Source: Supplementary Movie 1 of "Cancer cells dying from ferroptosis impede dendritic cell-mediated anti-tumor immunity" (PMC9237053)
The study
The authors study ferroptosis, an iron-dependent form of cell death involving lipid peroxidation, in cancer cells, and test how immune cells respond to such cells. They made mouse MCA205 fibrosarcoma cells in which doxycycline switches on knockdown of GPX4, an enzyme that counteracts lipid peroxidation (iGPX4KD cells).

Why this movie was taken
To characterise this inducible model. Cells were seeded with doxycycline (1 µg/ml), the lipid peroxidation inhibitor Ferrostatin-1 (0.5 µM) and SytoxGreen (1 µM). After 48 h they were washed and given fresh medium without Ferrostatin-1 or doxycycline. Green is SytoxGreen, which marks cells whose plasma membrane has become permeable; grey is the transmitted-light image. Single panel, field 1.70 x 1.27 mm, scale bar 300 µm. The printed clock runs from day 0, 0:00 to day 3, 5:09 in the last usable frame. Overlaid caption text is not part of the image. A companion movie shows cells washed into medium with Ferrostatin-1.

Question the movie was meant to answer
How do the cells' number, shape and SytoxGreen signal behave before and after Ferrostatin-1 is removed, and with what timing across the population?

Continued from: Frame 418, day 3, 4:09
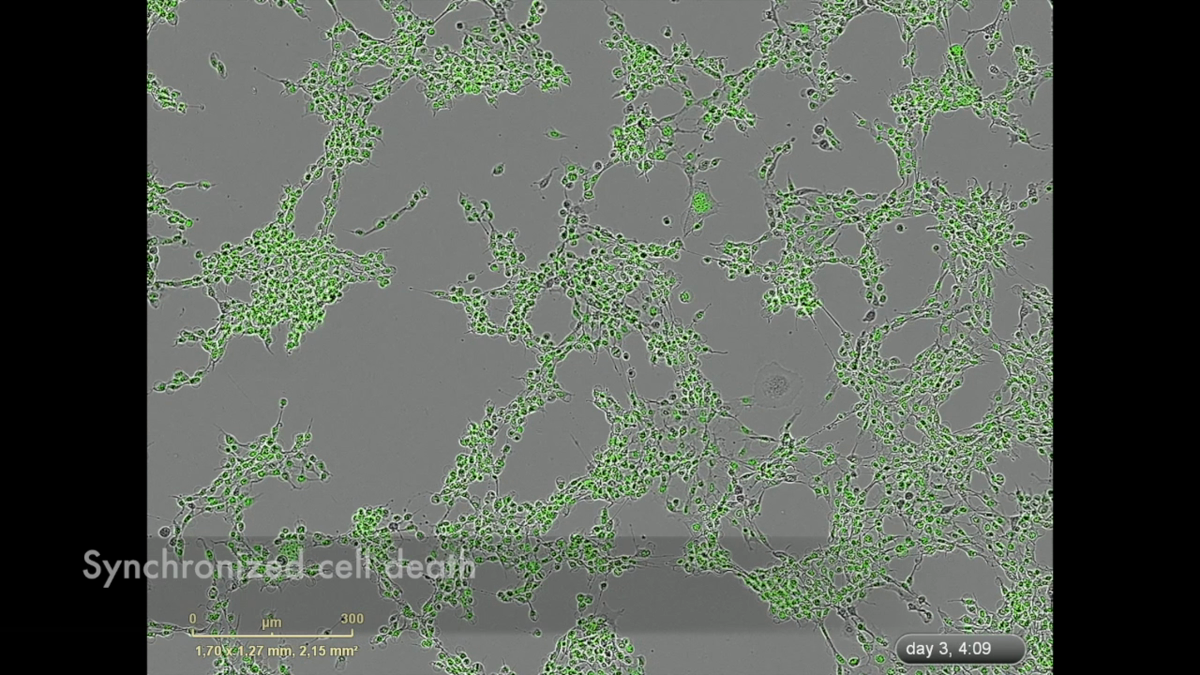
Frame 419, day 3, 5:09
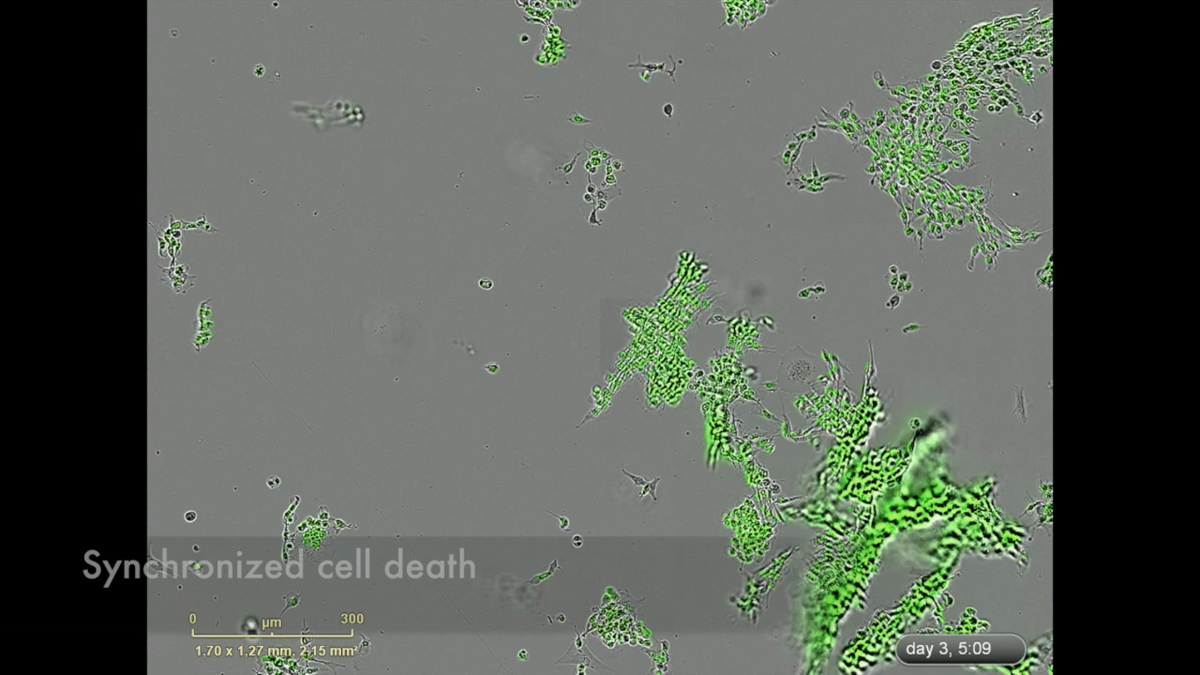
The dead fibrosarcoma layer now comes off the plastic. Within one recorded hour, 8 to 11 h after Ferrostatin-1 removal, most strands disappear from the left and centre, while SytoxGreen-positive sheets fold and pile up toward the lower right. Cells leave as connected sheets, so their links to one another, or entangled processes and matrix, outlast their grip on the substrate. Permeabilised cells cannot maintain the ATP and tension that keep focal adhesions working, which probably left the layer held only passively. The force probably came from moving the plate: remaining attached cells here and the companion well's cells are displaced by a similar 50 to 60 µm in the same direction. The living companion sheet stays attached through the same step, so the detachment here reflects weakened adhesion.

The reduced labelled area therefore reflects detachment, not recovery, and the intense signal in the folds comes largely from stacked, out-of-focus cells rather than new dye entry.

The unlabelled giant cell remains spread, whereas its SytoxGreen-positive counterpart near the upper centre is gone. This is no evidence of survival, because labelled, dead cells beside it are also still attached and spread. A few other cells left on the bared plastic show little or no label.

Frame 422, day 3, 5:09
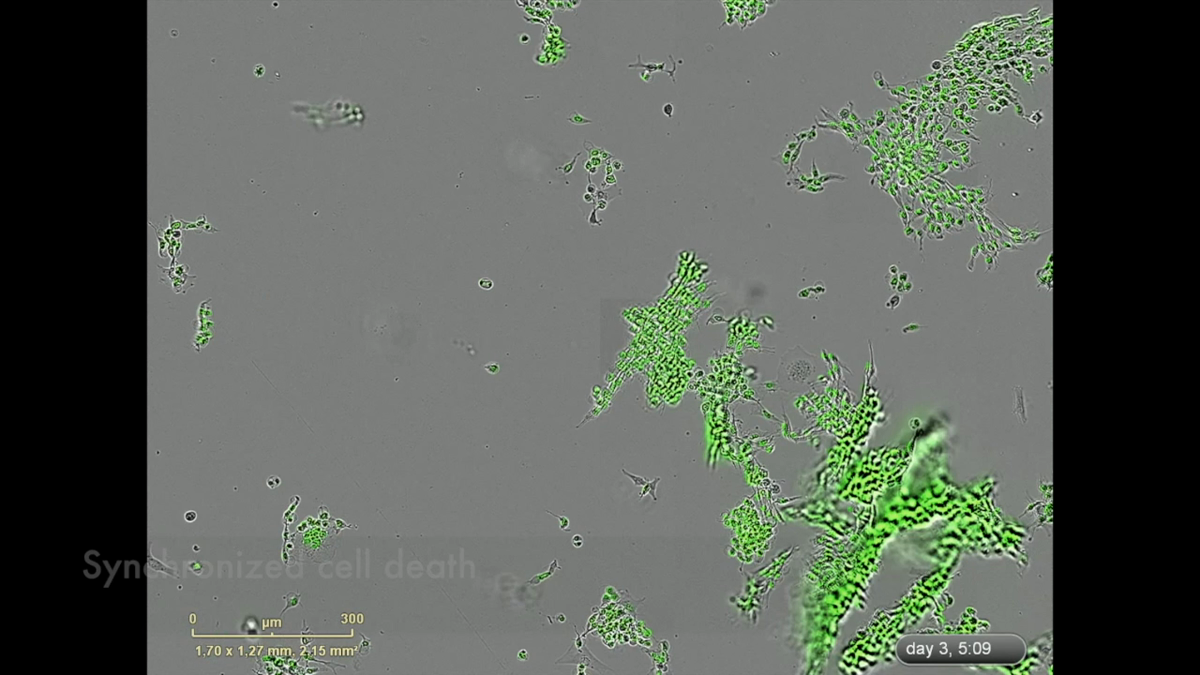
The fibrosarcoma cells show no further response because no biological time has passed: the clock is held at day 3, 5:09, and every folded sheet, attached cell and SytoxGreen-positive body is unchanged while the caption fades. Neither further detachment nor survival of the unlabelled giant cell can be judged from this.

The held state does show that detachment was uneven. At the upper right, SytoxGreen-positive cells still form a flat, in-focus sheet, many of them elongated, whereas much of the left and centre is bare. Cells there died with less rounding, so they may have kept more of their adhesions or retraction fibres when their membranes failed; uneven flow across the well could equally explain it.

Overall, growth with Ferrostatin-1 followed by near-simultaneous rupture hours after its removal fits dependence on lipid-radical trapping. The companion well supports this: washed and returned to Ferrostatin-1, its sheet also tears and partly rounds but then re-spreads and regrows to its former cover by the same clock time, without a wave of SytoxGreen.

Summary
MCA205 cells normally use GPX4 to detoxify lipid peroxides. With GPX4 knocked down, Ferrostatin-1 can substitute by trapping lipid radicals. The seeded cells attached and elongated within 3 h, then migrated and multiplied into a dense sheet with gaps by day 2, 18:00. SytoxGreen marked only a small minority (about 20 bodies), mostly persistent remains.

Ferrostatin-1 removal is captioned at day 2, 18:00, but recording stops until 23:09, when the sheet had already broken into strands with many round cells. Rounding increased by day 3, 0:09, mostly without dye. Cells then ballooned and membranes failed across nearly the whole population, chiefly between 1:09 and 3:09. By 5:09 the dead layer had largely detached as connected, folded sheets.

The likely sequence is loss of radical trapping, peroxide build-up, failing shape and adhesion, swelling, then permeabilisation. Neither GPX4 nor lipid peroxidation was imaged, so the molecular steps are inferred.

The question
Before removal, cells multiply and spread with rare labelling (day 0, 0:00; day 1, 22:00; day 2, 18:00). Afterwards they retract and round (day 3, 0:09), and detected labelled bodies rise from about 40 to 160, 400 and 460 at 0:09, 1:09, 2:09 and 3:09. Regions reach half their final label within about 45 minutes of one another, the lower right last. Cell loss at 5:09 is detachment after death.

The exact delay is uncertain. The companion well is undisturbed at 18:00 and disrupted at 21:09, so if both wells were washed together, removal fell between those times and rupture follows it by 4–9 h. The captioned 66 h also differs from the stated 48 h. The companion supports the cause: washed but returned to Ferrostatin-1, its sheet also tears and rounds, then re-spreads and regrows without a SytoxGreen wave. Gaps after washing are therefore not specific to ferroptosis; persistent rounding and mass labelling are.

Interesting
First, death is nearly synchronous across 1.7 mm. A single ferroptotic trigger wave at the 5.5 µm/min reported elsewhere (PMC11639682) would need about five hours to cross, so a shared threshold or many foci is more likely, although spread between touching cells, also reported (PMC11947162), could act locally. The timing is fairly certain, the cause is not. Minute-scale imaging with a lipid-peroxidation probe, at controlled densities and with gaps between cell patches, would test this.

Second, two giant flat cells diverged: one became labelled while spread by day 3, 0:09, the other lost a faint signal and stayed unlabelled and attached at 5:09. Attachment does not show survival, because labelled cells beside it also stayed. Ploidy, residual GPX4 or FSP1 could differ. Two cells make this weak evidence; a viability dye, DNA content and single-cell GPX4 staining would help.

Third, before washout, labelled remains moved with living cells and broke into grains. Tumour cells may engulf or mechanically disperse corpses, with possible consequences for what immune cells encounter. The reshaping is clear, engulfment uncertain. Confocal imaging with membrane and lysosome markers, with and without uptake inhibitors, would distinguish them.

